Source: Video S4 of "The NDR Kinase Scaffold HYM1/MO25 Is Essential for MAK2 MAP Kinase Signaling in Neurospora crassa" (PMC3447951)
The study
The authors ask how the conserved protein HYM1/MO25 relates to two kinase pathways, the COT1 NDR kinase complex and the NRC1-MEK2-MAK2 MAP kinase cascade, using mutants, biochemistry and live imaging of tagged proteins in hyphae and germinating spores.

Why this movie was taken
It is one of a series of time courses, one per tagged protein, filmed while hyphae form septa (cross-walls). Here the protein is MEK2, the middle kinase (MAPKK) of the cascade, fused to GFP. The fusion is described as functional; native and ccg-1 promoter versions were made, and which one is shown here is not stated. Three panels show the same field: left, MEK2-GFP (green); middle, FM4-64, a dye that stains the plasma membrane (red); right, the two merged. Images were taken every 15 s; the printed clock runs from 0 to 5 min 45 s over 24 frames. Scale bar 10 µm.

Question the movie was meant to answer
Where is MEK2-GFP in the hypha while a septum forms, and does its distribution change over time?

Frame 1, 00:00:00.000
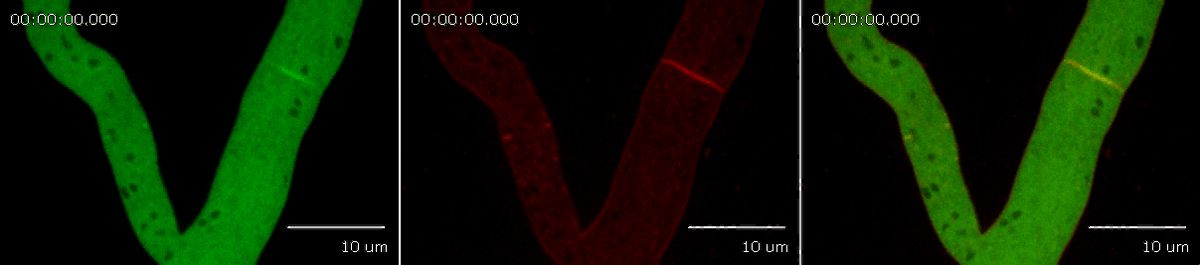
A Neurospora hypha is a multinucleate tube whose cytoplasm is partitioned by septa. From other work, a cortical actomyosin ring marks the site, then constricts at the advancing edge while membrane is added and wall is laid down behind it, leaving a central pore through which cytoplasm can pass [PMC4011870]. MEK2 is the MAPKK that receives signal from NRC1 and activates MAK2, a cascade best known for cell communication and fusion; the movie asks whether it also goes to the septum, and when.

Most MEK2-GFP is now cytosolic, filling both branches except for small rounded organelles, mostly about 1 µm across, that exclude it, probably vacuoles or nuclei. The two branches hold septa at different stages. The wider one already has a septum whose FM4-64-stained membrane spans the hypha, and MEK2 is enriched along its middle rather than out to the side walls. In the narrower branch, paired FM4-64 marks on opposite walls, one already a short inward stub, are probably an optical section through a membrane ring just beginning to ingress, with about 3.5 µm still open. MEK2 already forms a small faint spot at the mark on the fork's inner wall, with only a doubtful patch at the outer-wall stub, so it may be present at this site from the start of ingression. One MEK2-excluding organelle lies beside the outer-wall stub.

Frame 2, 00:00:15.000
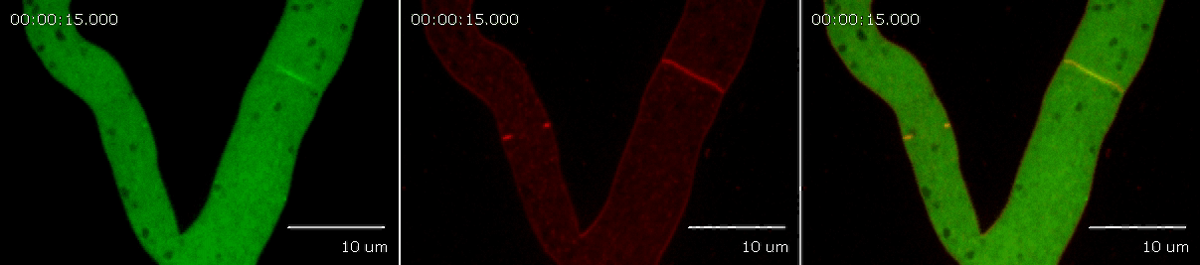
The new septum in the narrow branch is gaining membrane: the paired FM4-64 marks are brighter, and the fainter one is now a distinct spot facing the short stub on the opposite wall. This fits early ingression of a membrane ring, probably fed by vesicle fusion behind the actomyosin ring, although the gap between the two sides, about 3.5 µm, has barely narrowed. MEK2 keeps its small spot at the inner-wall mark, which makes real recruitment likelier than a one-frame fluctuation; the outer-wall stub still shows no secure signal. MEK2 therefore seems to be there while the membrane is only beginning to fold in, rather than arriving after the membrane has built up.

At the completed septum, MEK2 keeps its band across the middle. Most organelles that exclude MEK2 have meanwhile been rearranged in both branches, too far to match one by one across 15 s, showing that the cytoplasm is being moved by streaming, motor transport or both. The one beside the outer-wall stub has stayed put, so it may be held at the cortex. A MEK2 band that stays put amid this movement is probably anchored to the septum, though its individual molecules could still be exchanging.

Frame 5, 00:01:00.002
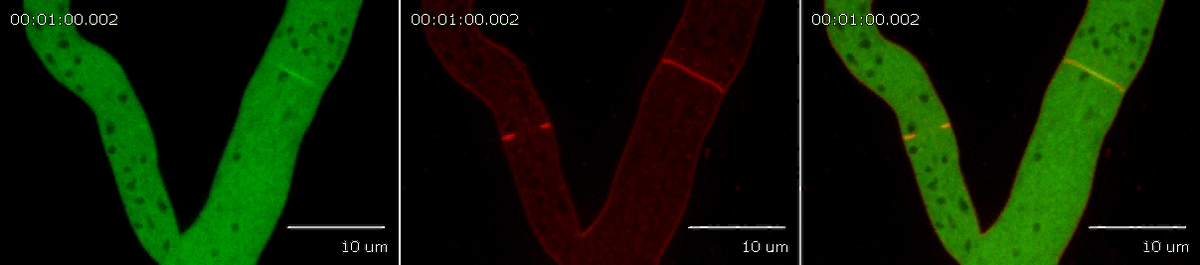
The narrow branch is now extending its septum inward: both FM4-64 stubs have lengthened, the former spot has become a short bar, and the gap between them has shrunk from about 3.5 to 2.9 µm. Gradual advance from both walls supports the ring reading, with contraction probably coupled to membrane delivery and wall synthesis behind it. MEK2 stays with the stubs: its spot on the inner-wall side has been present in every frame, has shifted slightly inward with the stub, and a weaker counterpart shows at the outer-wall stub. The signal is faint, but its persistence at the moving edge points to early recruitment. Organelles lie on both sides of the site, and the middle is still open.

At the completed septum, MEK2 remains on the inner part, brightest over about 3 µm with dim tails reaching about 4 µm of a septum more than 7 µm across, leaving the ends near the walls marked mainly by FM4-64. MEK2 therefore probably covers the central septal plate rather than a pore alone. More MEK2-excluding organelles now crowd the side away from the fork; transport could explain this, but the frames do not show whether the septum is holding them back.

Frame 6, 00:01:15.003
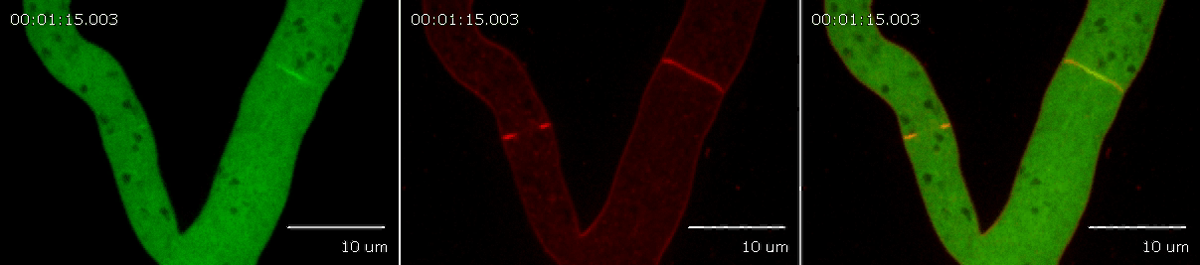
The narrow branch continues to close its septum gradually. Both FM4-64 stubs reach slightly further inward, and the opening between them shrinks from about 2.9 to 2.8 µm. That step is within the measurement limit, but it continues the earlier trend and fits a ring that constricts only as fast as membrane and wall can be built behind it. MEK2 remains faintly enriched on both stubs, more clearly on the inner-wall side, and its signal has moved inward together with the membrane edge since ingression began. Probably MEK2 is carried with the constricting ring or keeps binding the newest membrane.

The organelles that exclude MEK2 have been redistributed again, and two now lie just on the fork side of the growing septum. The opening still looks wide enough for them, but none is caught passing through. At the completed septum, MEK2 keeps its central band, which favours stable association with the mature plate over a brief pulse of recruitment.

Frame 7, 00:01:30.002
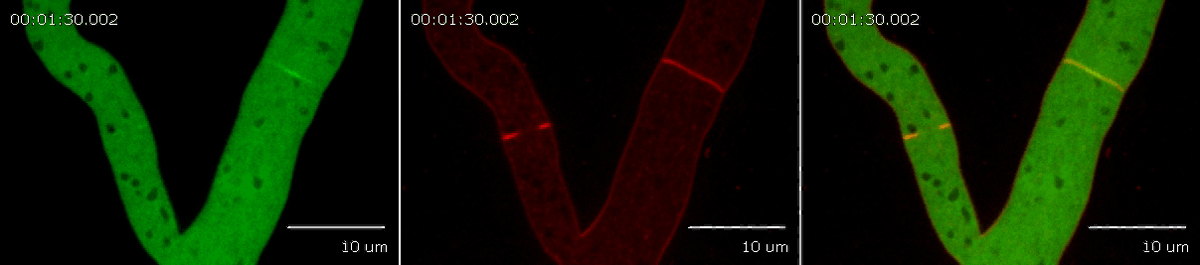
The narrow branch is still building its septum inward: the FM4-64 stubs reach further, and the opening shrinks to roughly 2.4 µm. This is consistent with slow ring constriction coupled to membrane and wall delivery. MEK2 continues to mark the stub nearer the fork's inner wall, as it has since ingression began, and remains fainter on the opposite stub, where an adjacent MEK2-excluding organelle makes the signal harder to judge. The enrichment is weak against the cytosolic pool, so its presence from frame to frame counts for more than its brightness in any one.

The cytoplasm stays mobile on both sides. MEK2-excluding organelles now gather between the growing septum and the fork, while another lies against the septum's far side; no crossing is caught. At the completed septum, the earlier crowd on the side away from the fork has thinned, so it was probably passing traffic rather than lasting retention, although organelles may also have left the focal plane. MEK2 keeps its central band there.

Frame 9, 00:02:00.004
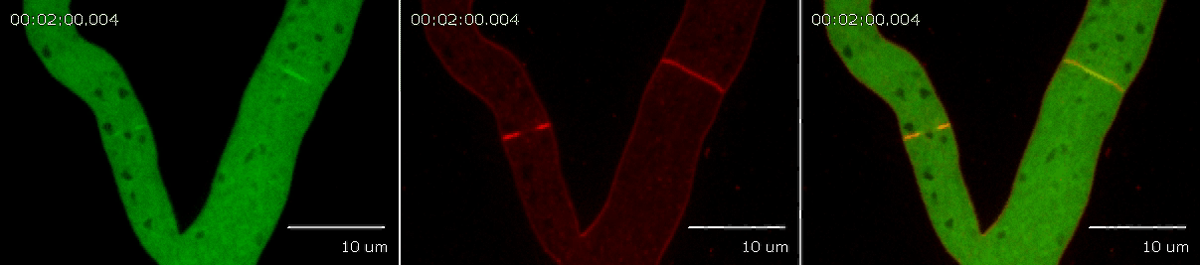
The growing septum is now carrying more MEK2. Short, faint lines stand out above the cytosolic pool on both FM4-64 stubs, and they are more distinct than the small spots seen earlier, so MEK2 is being added as ingression proceeds rather than first arriving now. They lie toward the inner ends of the stubs, so MEK2 probably travels with the advancing edge. If it then stays with the membrane laid down last, that could explain why the completed septum carries MEK2 across its middle but not out to the walls.

Ingression continues steadily, narrowing the opening from about 2.4 to 1.8 µm in 30 s. An organelle that excludes MEK2 was caught lying in the opening itself at 1:45, and one now sits just on its fork side, within 0.5 µm of the septal plane. The cytoplasm is therefore continuous across the site and organelles can enter the closing ring, although 15 s steps do not show whether this is the same organelle completing a passage. At the completed septum, MEK2 keeps its central band.

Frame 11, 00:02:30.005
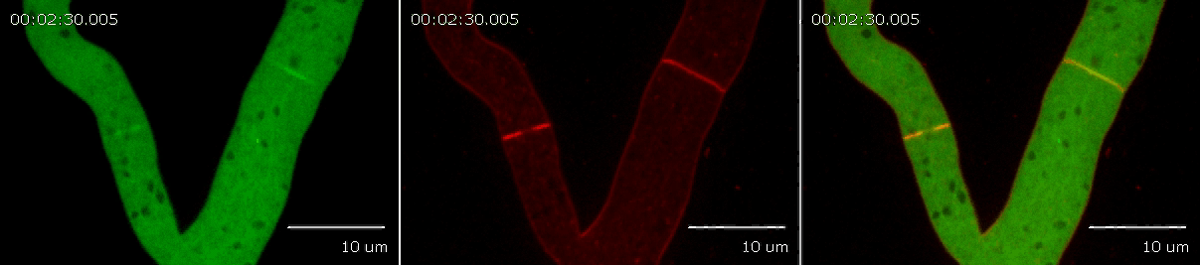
The narrow branch's septum is now about three-quarters built, and MEK2 is moving inward with its edge. Both FM4-64 stubs advance until the opening is only about 1.3 µm, still closing at close to 1 µm per minute, so the ring constricts at an even pace. The MEK2 lines persist on both sides. The line nearer the fork's inner wall previously reached almost to that wall but now lies further in, and MEK2 has faded from the outer stretch although FM4-64 there is as bright as before. This supports MEK2 following the leading edge, probably with ring-associated proteins, rather than coating the whole new membrane. It also argues against the signal being dye leaking into the MEK2 channel, though the signal remains weak.

Several MEK2-excluding organelles now lie deeper toward the fork, with few beside the opening, so traffic continues but shows no pile-up at the narrowing site. The completed septum keeps its central MEK2 band.

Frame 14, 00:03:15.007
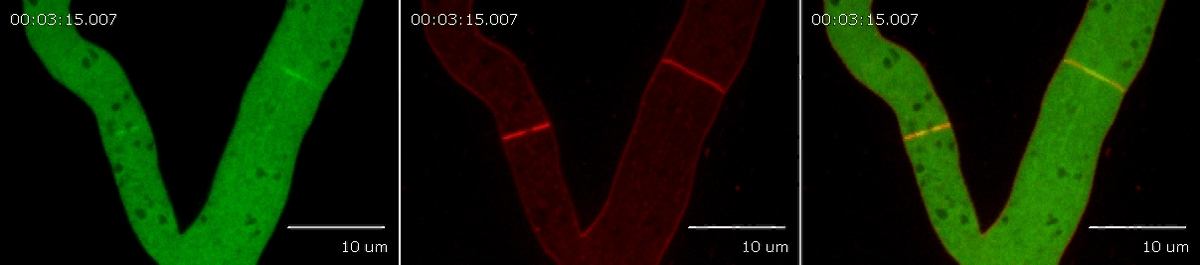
The narrow branch has nearly finished its septum: the ring has constricted to a small central opening, and the FM4-64 bars now almost meet. The gap shrank from about 1.3 to roughly 0.6 µm over 45 s, the same pace of about 1 µm per minute as before, so the ring shows no sign of slowing yet, although a gap this small is near the resolution limit.

MEK2 stays in two short lines flanking the opening, while the outer membrane near the walls remains unenriched. The lines have brightened as the edge moved inward and, relative to the cytosol, now approach the older septum's band. MEK2 therefore builds up during constriction, perhaps because a shrinking ring concentrates it, because more is recruited, or both.

MEK2-excluding organelles gathered just beyond the septum, away from the fork, and now lie on both sides. At 3:00 one lay against or within the closing opening, slightly to the far side; one now lies about half a micrometre beyond it. A blocked or reversed passage would look like this, but so would two different organelles. The organelle beside the outer-wall stub has not moved since ingression began, unlike the others.

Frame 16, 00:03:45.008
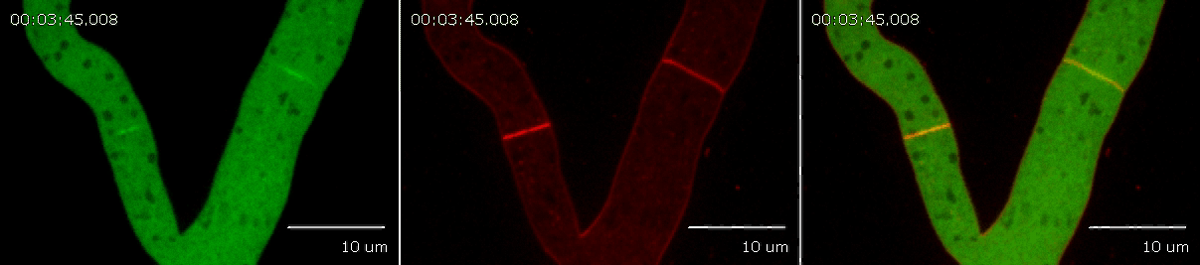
The narrow branch has now brought its septum to near completion: the last central gap in FM4-64 shrank and the bars joined into one membrane line from wall to wall, with only a dim notch left at the centre. This does not show a sealed plate, because a Neurospora pore could now be too small to resolve or lie outside the focal plane.

As the edges met, the two MEK2 lines joined into one line over roughly the middle 2 µm, with the outer septum little enriched. The new septum thus reproduces the central pattern of the older one, supporting MEK2 moving in with the edge. Its local enrichment over the cytosol is now close to the older band's; the older band looks stronger partly because it is longer, on a wider septum.

In the wider branch, what looks like one cluster of MEK2-excluding organelles travels from near the fork toward the completed septum at about 0.3 µm/s. Streaming or motors could carry it; none is seen crossing the septum.

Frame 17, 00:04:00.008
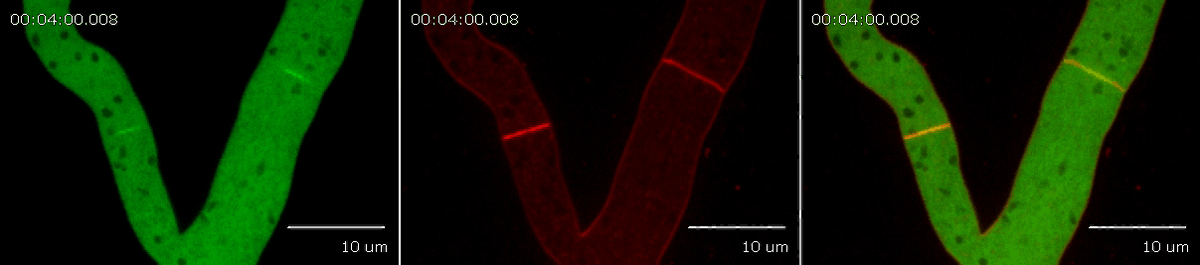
The hypha's completed septum probably remains a conduit. In the wider branch, most of the MEK2-excluding organelles lying 2-3 µm from the septum on its fork side are gone. One now sits about 1 µm from it, near the middle, while additional organelles have appeared beyond it, including a faint one almost directly opposite. This pattern would fit continued transport toward the septum and passage through a central pore. However, no organelle is caught in the opening, and 15 s is long enough for some to leave the focal plane or arrive from farther along the branch, so crossing remains an inference.

MEK2 keeps its central band on this septum as the traffic beside it changes, again favouring anchorage to the plate over association with passing organelles.

The narrow branch's new septum stays joined from wall to wall in FM4-64, so closure was not a one-frame flicker, though a dim central notch remains. Its central MEK2 line persists without brightening further, showing that the enrichment outlasts the meeting of the edges.

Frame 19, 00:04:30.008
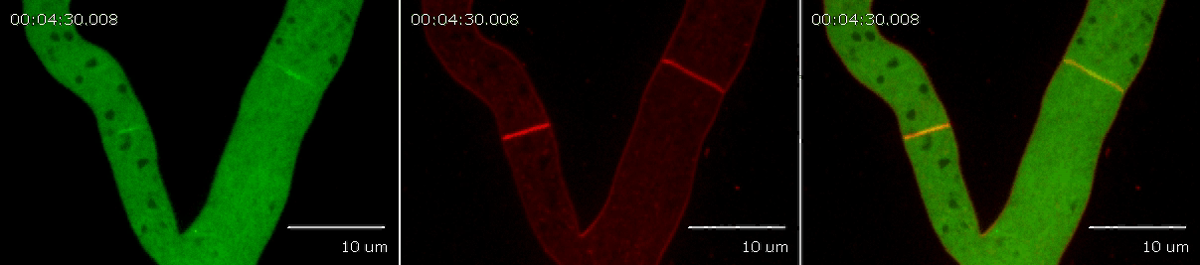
The new septum in the narrow branch has entered a stable phase. FM4-64 now spans it evenly, the central notch having filled, and MEK2 keeps its short central line 45 s after the edges met. MEK2 therefore does not leave promptly with the end of constriction. In other work, actin, myosin and the formin leave a finished Neurospora septum, whereas the anillin-like protein BUD-4 rides the leading edge and then stays on the inner half of the plate [PMC4011870]; MEK2 behaves more like BUD-4. Its line has neither clearly brightened nor spread outward, so its build-up appears to have ended with constriction.

In the wider branch, the fork-side cytoplasm has lost nearly all its MEK2-excluding organelles, including the one beside the completed septum, while its even MEK2 pool remains. Several organelles persist beyond that septum, but their number has not clearly risen. This weakens my earlier inference of passage through the pore: movement back toward the fork or out of focus would also explain the clearing. The narrow branch still carries organelles on both sides of its septum, so the clearing is local.

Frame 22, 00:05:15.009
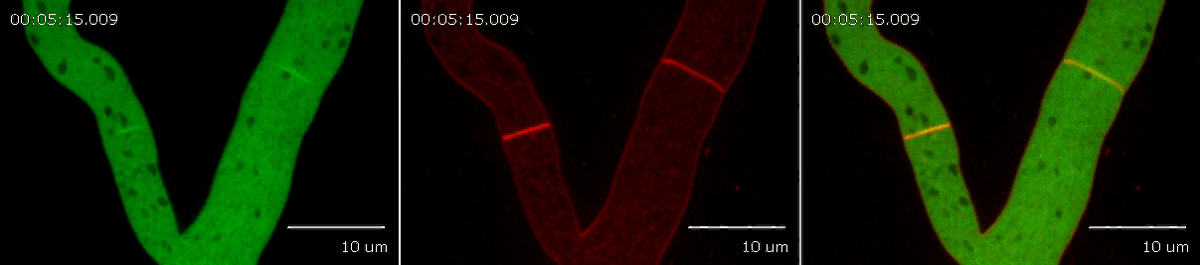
The new septum has stayed stable, while the cytoplasm beside it keeps moving. FM4-64 still spans the narrow branch, and MEK2 holds its central line about 90 s after apparent closure, without a clear gain beyond frame-to-frame variation. Persistent binding to the finished inner plate now looks likelier than a role confined to constriction. An elongated MEK2-excluding organelle now presses against the line's far side, with a smaller one nearly opposite. One organelle squeezing through an unresolved pore would look like this, but so would two separate organelles.

In the wider branch, organelles have repopulated the fork side, so the earlier clearing was a passing lull in traffic. The older septum, nearly straight before, now bows slightly away from the fork. The plate is probably flexible and pushed by a small pressure difference or cytoplasmic flow, though a slight focal shift could contribute. Its MEK2 band remains central, as expected if MEK2 is attached to the plate.

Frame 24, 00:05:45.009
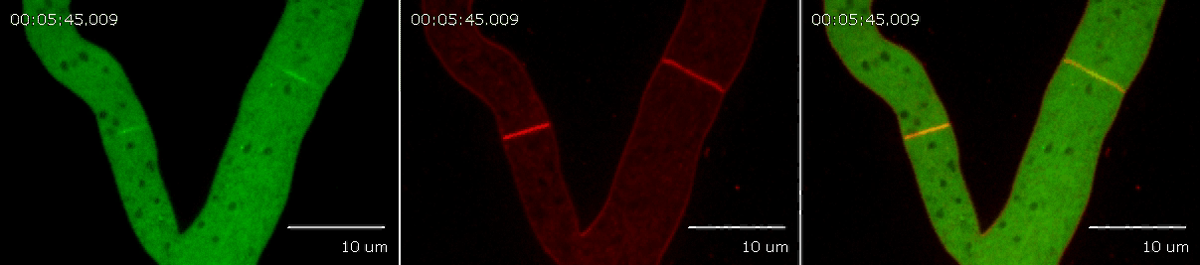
The hypha ends the movie with two finished septa that both retain MEK2 on their inner plates while cytoplasmic traffic continues. In the narrow branch, the central MEK2 line has now outlasted apparent closure by two minutes, while FM4-64 spans wall to wall. MEK2 was therefore present as ingression began, moved in with the edge and stayed, without brightening after closure. The older septum's band is longer and slightly stronger over its cytosol; greater hyphal width, focus or slow maturation could each explain that. What MEK2 does there, and whether it is active, cannot be read from its position.

The older septum straightened within 15 s and has stayed nearly straight, so its bow was transient. Elastic recoil after a brief pressure or flow imbalance would explain this, as would a focal shift. The elongated organelle has left the new septum's far side, again without a visible crossing, so pore passage remains unproven. The organelle beside the outer-wall end of the new septum is still in place, as it has been throughout. It is probably tethered there; Woronin bodies, which Neurospora holds at the cortex [PMC2690989], are one candidate.

A tiny MEK2-GFP speck appears in the wider branch, as single specks have in a few earlier frames. They could be small clusters, since tagged MEK2 forms cytoplasmic puncta in other work [PMC4238974], or noise.

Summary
Neurospora divides its tubular hyphae with septa. From other work, an actomyosin ring constricts while membrane and wall are added behind it, leaving a pore [PMC4011870]. Here the wider branch already had a complete septum, carrying a central MEK2 band throughout, while the narrow branch built one. Its FM4-64-stained membrane began as paired marks on opposite walls at 0:00 and grew inward at a steady pace, narrowing the opening by about 1 µm per minute: about 3.5 µm at 0:15, 2.9 µm at 1:00, 1.8 µm at 2:00, 1.3 µm at 2:30 and 0.6 µm at 3:15. The edges joined by 3:45 and a dim central notch filled after 4:00. An unresolved pore may remain. MEK2 stayed mostly cytosolic. A faint spot marked the inner-wall side from 0:00, joined by a weaker one on the outer-wall side within the first minute; these moved inward with the edge, grew into distinct lines by 2:00, fused by 3:45 and persisted to 5:45 without further gain. Most MEK2-excluding organelles kept moving. One lay in the closing ring at 1:45 and another in or against it at 3:00, but no complete crossing was seen.

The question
MEK2 is mainly cytosolic, and a small fraction concentrates at septa. At the forming septum it is faintly enriched from the start of the movie, when ingression is just beginning, follows the constricting edge inward while building up, and ends as one line on the middle 2 µm at 3:45-5:45. The membrane near the walls loses MEK2 while staying bright in FM4-64, so the signal is not dye leaking between channels. The older septum's central band shows no lasting change. The movie answers where MEK2 goes clearly, and when only partly: this is one septation event, the early signal is weak, and filming began with membrane marks already present, so arrival before ingression cannot be judged. It does not show MEK2 activity or whether septation needs MEK2.

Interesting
1. MEK2 rides the edge and then stays on the inner plate, whereas actin-ring proteins leave finished septa; the anillin-like BUD-4 does both in other work [PMC4011870]. A BUD-4-like scaffold could hold MEK2. I am confident of the pattern, but not of the mechanism. Tagged MEK2 still reaches septa without the cascade's scaffold HAM-5 [PMC4238974], so another anchor is likely. Co-imaging MEK2 with BUD-4 and myosin, and imaging MEK2 in bud-4 mutants, would test this.

2. MEK2 accumulates during constriction and then plateaus for two minutes at a local enrichment close to the older septum's, whose band is longer. A fixed number of binding sites laid down with the inner plate is possible; slow later growth is not excluded. My confidence is moderate. Longer imaging of many septa would test accumulation; FRAP would show whether MEK2 is stably bound or exchanging.

3. One MEK2-excluding organelle stayed beside the outer-wall end of the new septum in every frame while others streamed past. It is probably tethered, perhaps a Woronin body, which Neurospora holds at the cortex [PMC2690989]. I am confident that it stays, but not of its identity. A HEX-1 marker would test this.

4. The older septum bowed briefly by about 0.2 µm at 5:15. A flexible plate may respond to flow or pressure differences. My confidence is low, since focus could contribute. Fast z-stacks with tracked organelles and a mild osmotic shock would test this and reveal any passage through the pore.

